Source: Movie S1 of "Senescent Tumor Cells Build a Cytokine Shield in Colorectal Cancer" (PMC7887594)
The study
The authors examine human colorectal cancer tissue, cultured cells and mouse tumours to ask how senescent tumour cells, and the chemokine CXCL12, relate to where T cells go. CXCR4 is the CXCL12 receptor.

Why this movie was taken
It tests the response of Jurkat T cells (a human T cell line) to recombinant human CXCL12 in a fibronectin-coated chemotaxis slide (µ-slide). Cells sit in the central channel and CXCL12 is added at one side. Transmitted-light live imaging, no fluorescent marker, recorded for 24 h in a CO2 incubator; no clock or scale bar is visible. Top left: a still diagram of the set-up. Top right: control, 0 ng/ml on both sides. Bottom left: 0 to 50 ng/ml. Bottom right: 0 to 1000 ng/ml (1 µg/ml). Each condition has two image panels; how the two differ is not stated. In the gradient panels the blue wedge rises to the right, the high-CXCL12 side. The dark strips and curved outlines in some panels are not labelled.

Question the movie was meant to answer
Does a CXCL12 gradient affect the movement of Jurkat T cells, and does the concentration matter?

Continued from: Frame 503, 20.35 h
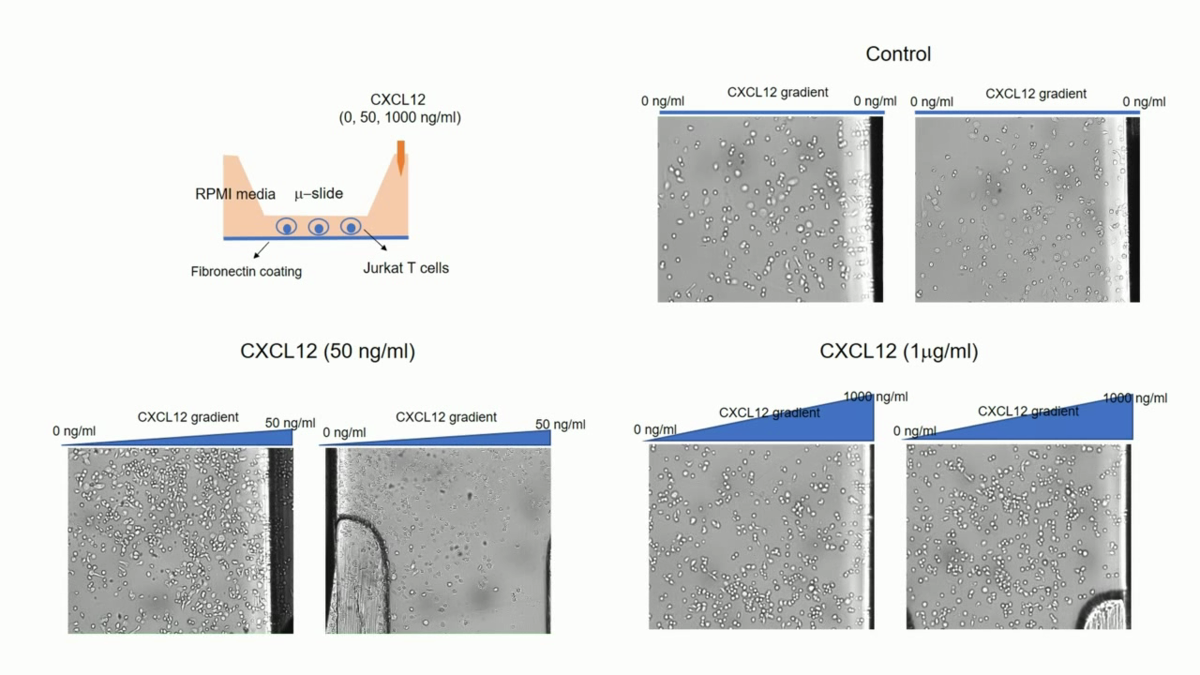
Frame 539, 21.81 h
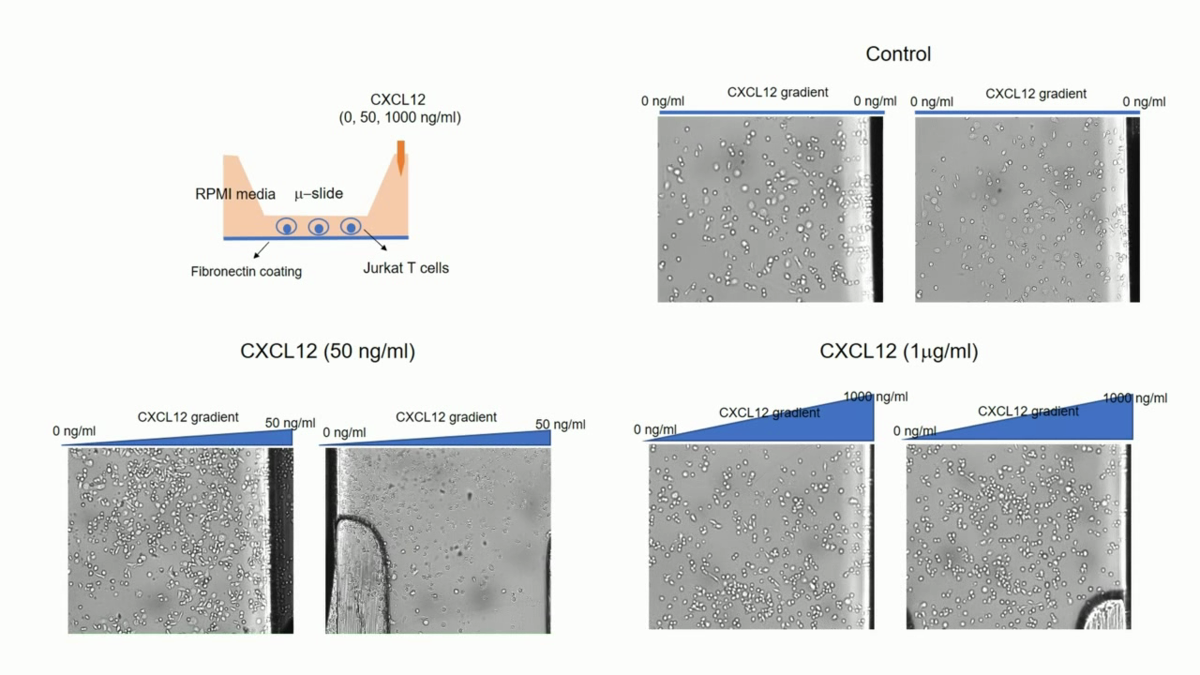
The Jurkat cells at 50 ng/ml are still displaced toward high CXCL12 over these 90 minutes, about four in five movers in each panel, whereas the 1 µg/ml and control cells show no net shift either way. Small groups at 50 ng/ml change partners and outline, and the crowding at right angles to the gradient remains. At 1 µg/ml, the groups are only modestly rearranged, and fewer cells move than in the control.

This bears on the desensitisation idea. If high-dose CXCL12 blinded cells by internalising or saturating CXCR4, the 50 ng/ml cells should show a bias that the 1 µg/ml cells lack, and that is the pattern here. It matches other work in which Jurkat cells steered well in a CXCL12 gradient averaging 25 nM but not at 75 nM (PMC7231302); 1 µg/ml is about 125 nM and 50 ng/ml about 6 nM. The pattern does not tell receptor loss from saturation or from dimer signalling, because nothing here reports CXCR4.

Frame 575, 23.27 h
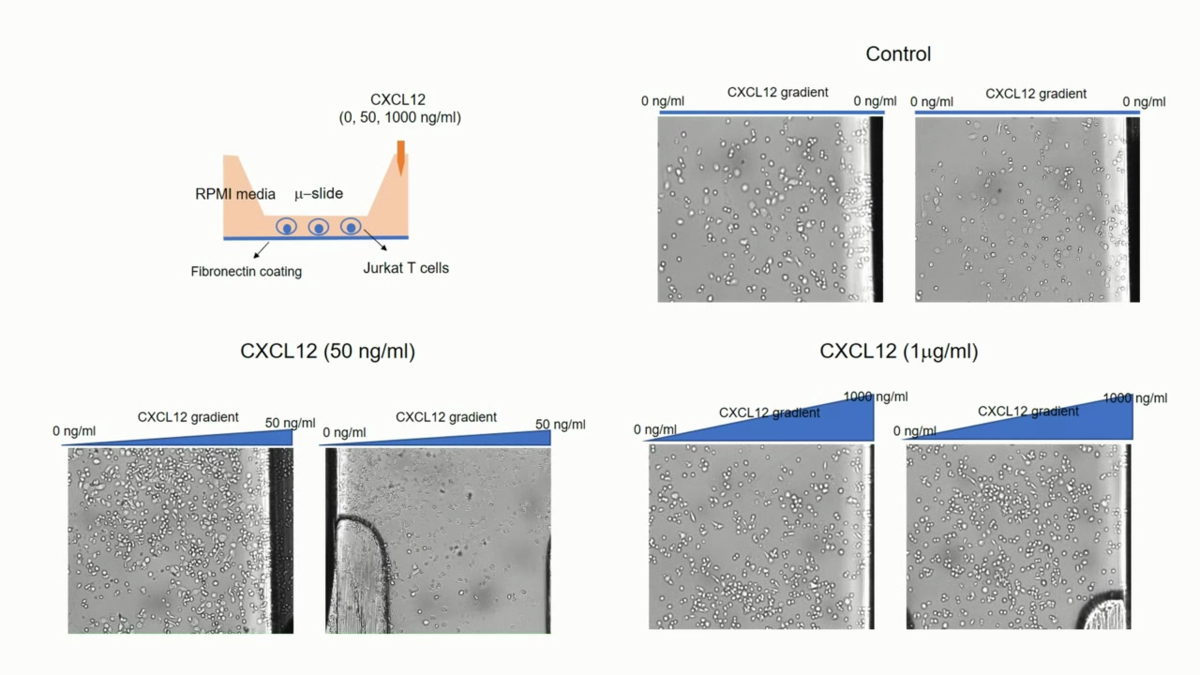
The Jurkat cells at 50 ng/ml are still active and still gaining ground toward CXCL12 late in the day, with about 70% of movers in the first panel and almost all in the second going up the slope. Cells shift within the crowd and small chains break and re-form, while the crowding at right angles to the gradient persists.

Dose also seems to affect how much cells move. At 1 µg/ml, about one cell in seven moves more than half a diameter in an hour, against about one in four in the control, and groups stay easier to recognise. High CXCL12 might restrain motility through CXCR4 internalisation, a dimer-type stop signal or stronger integrin adhesion, but denser cell–cell contacts could do the same, and the control is a single, sparser field. The first 1 µg/ml panel stops advancing at about 22.9 h, so its stillness at the end of this interval says nothing about the cells.

The movie therefore supports slow attraction at 50 ng/ml, and neither attraction nor repulsion at 1 µg/ml.

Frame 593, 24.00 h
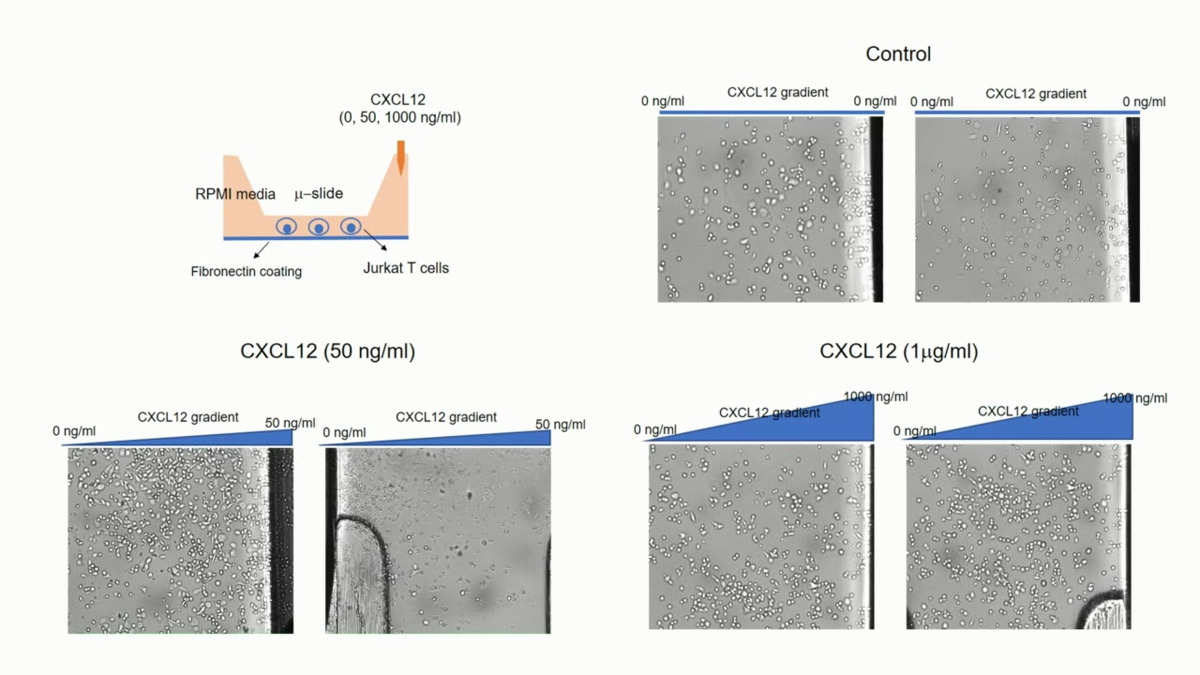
The Jurkat cells in the first 50 ng/ml panel end the 24 h still making small moves, with a weak remaining lean toward CXCL12, about two-thirds of movers. Cells in the second 1 µg/ml panel shift locally with no clear heading. The other panels cannot be compared over these 44 minutes: the first 1 µg/ml panel is a still image, and the control and second 50 ng/ml panels stop before the end. Apparent calm there is not cell behaviour.

Receptor occupancy may explain the difference between doses. In other work, CXCR4 binds CXCL12 with nanomolar affinity. At 1 µg/ml (about 125 nM), most receptors should be occupied over much of an ideal slope, leaving little front-to-back difference. At 50 ng/ml (about 6 nM) the slope should be more readable, but a cell of 10–15 µm in a millimetre-wide channel would still sense only a small difference, which could be why the drift is so slow. Uptake by the cells may flatten the slope further and weaken the late response.

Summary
Jurkat T cells can crawl on fibronectin by coupling integrin grip to actin protrusion and myosin contraction. From other work, CXCL12 acting through CXCR4 can steer this machinery when receptor occupancy differs between a cell's two ends. At 0 h the cells were spread across every field, mostly round, with some elongated. In the first 5 minutes they made only small, undirected shifts. From the first hours to the end, cells at 50 ng/ml moved slowly up the drawn gradient in both panels. In the first panel over 90% of clearly moving cells headed for the high side at first and about 70% late on; the whole population advanced only a tenth to a third of a cell diameter per hour, while neighbours and debris stayed put. Control cells changed shape and moved about as readily, but with no sustained direction. At 1 µg/ml, groups persisted, fewer cells moved, and their directions cancelled. Cell number rose in every condition. Saturated or desensitised CXCR4 could explain the loss of steering at the high dose, but the movie does not measure it.

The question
The movie gives a fairly clear answer in direction of travel, less so in crowding. A 50 ng/ml gradient is accompanied by slow net movement toward CXCL12 throughout 0–24 h, strongest in the first panel before about 9 h; a 1 µg/ml gradient is not, and the control has at most a faint early lean. Concentration therefore appears to matter. Repulsion at 1 µg/ml is not shown. The final spread of cells is poor evidence: numbers near the high side rose at 50 ng/ml, but also in the control. Limits are that each dose has only two fields, the two control panels show the same cells, density differs, no gradient was measured, some panels stop before 24 h, and a weak flow along the channel in the 50 ng/ml chamber is not excluded.

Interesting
First, the low dose steers and the high dose does not. This matches Jurkat cells that climbed CXCL12 at an average of 25 nM but not at 75 nM (PMC7231302). I am confident of the direction, fairly confident it is chemotaxis, and unsure of the mechanism. Tracer beads, a uniform 50 ng/ml control, CXCR4 blockade and surface CXCR4 staining would test it.

Second, control cells switch between round and elongated without added CXCL12, and some long cells stay anchored for hours. Polarity may arise spontaneously from integrin and PI3K activity, favoured by PTEN loss. I am confident of the shapes, but the mechanism is a guess. PTEN re-expression, α4β1/α5β1 blockade and actin imaging could test it.

Third, fewer cells move at 1 µg/ml than in the control, and groups persist. A stop signal from dimeric CXCL12, as reported for lymphoblastoid T cells (PMC8794816), stronger integrin adhesion or simple crowding could do this. Confidence is low to moderate, because density differs. Density-matched uniform doses, with CXCR4 or LFA-1 blockade, would separate these explanations.

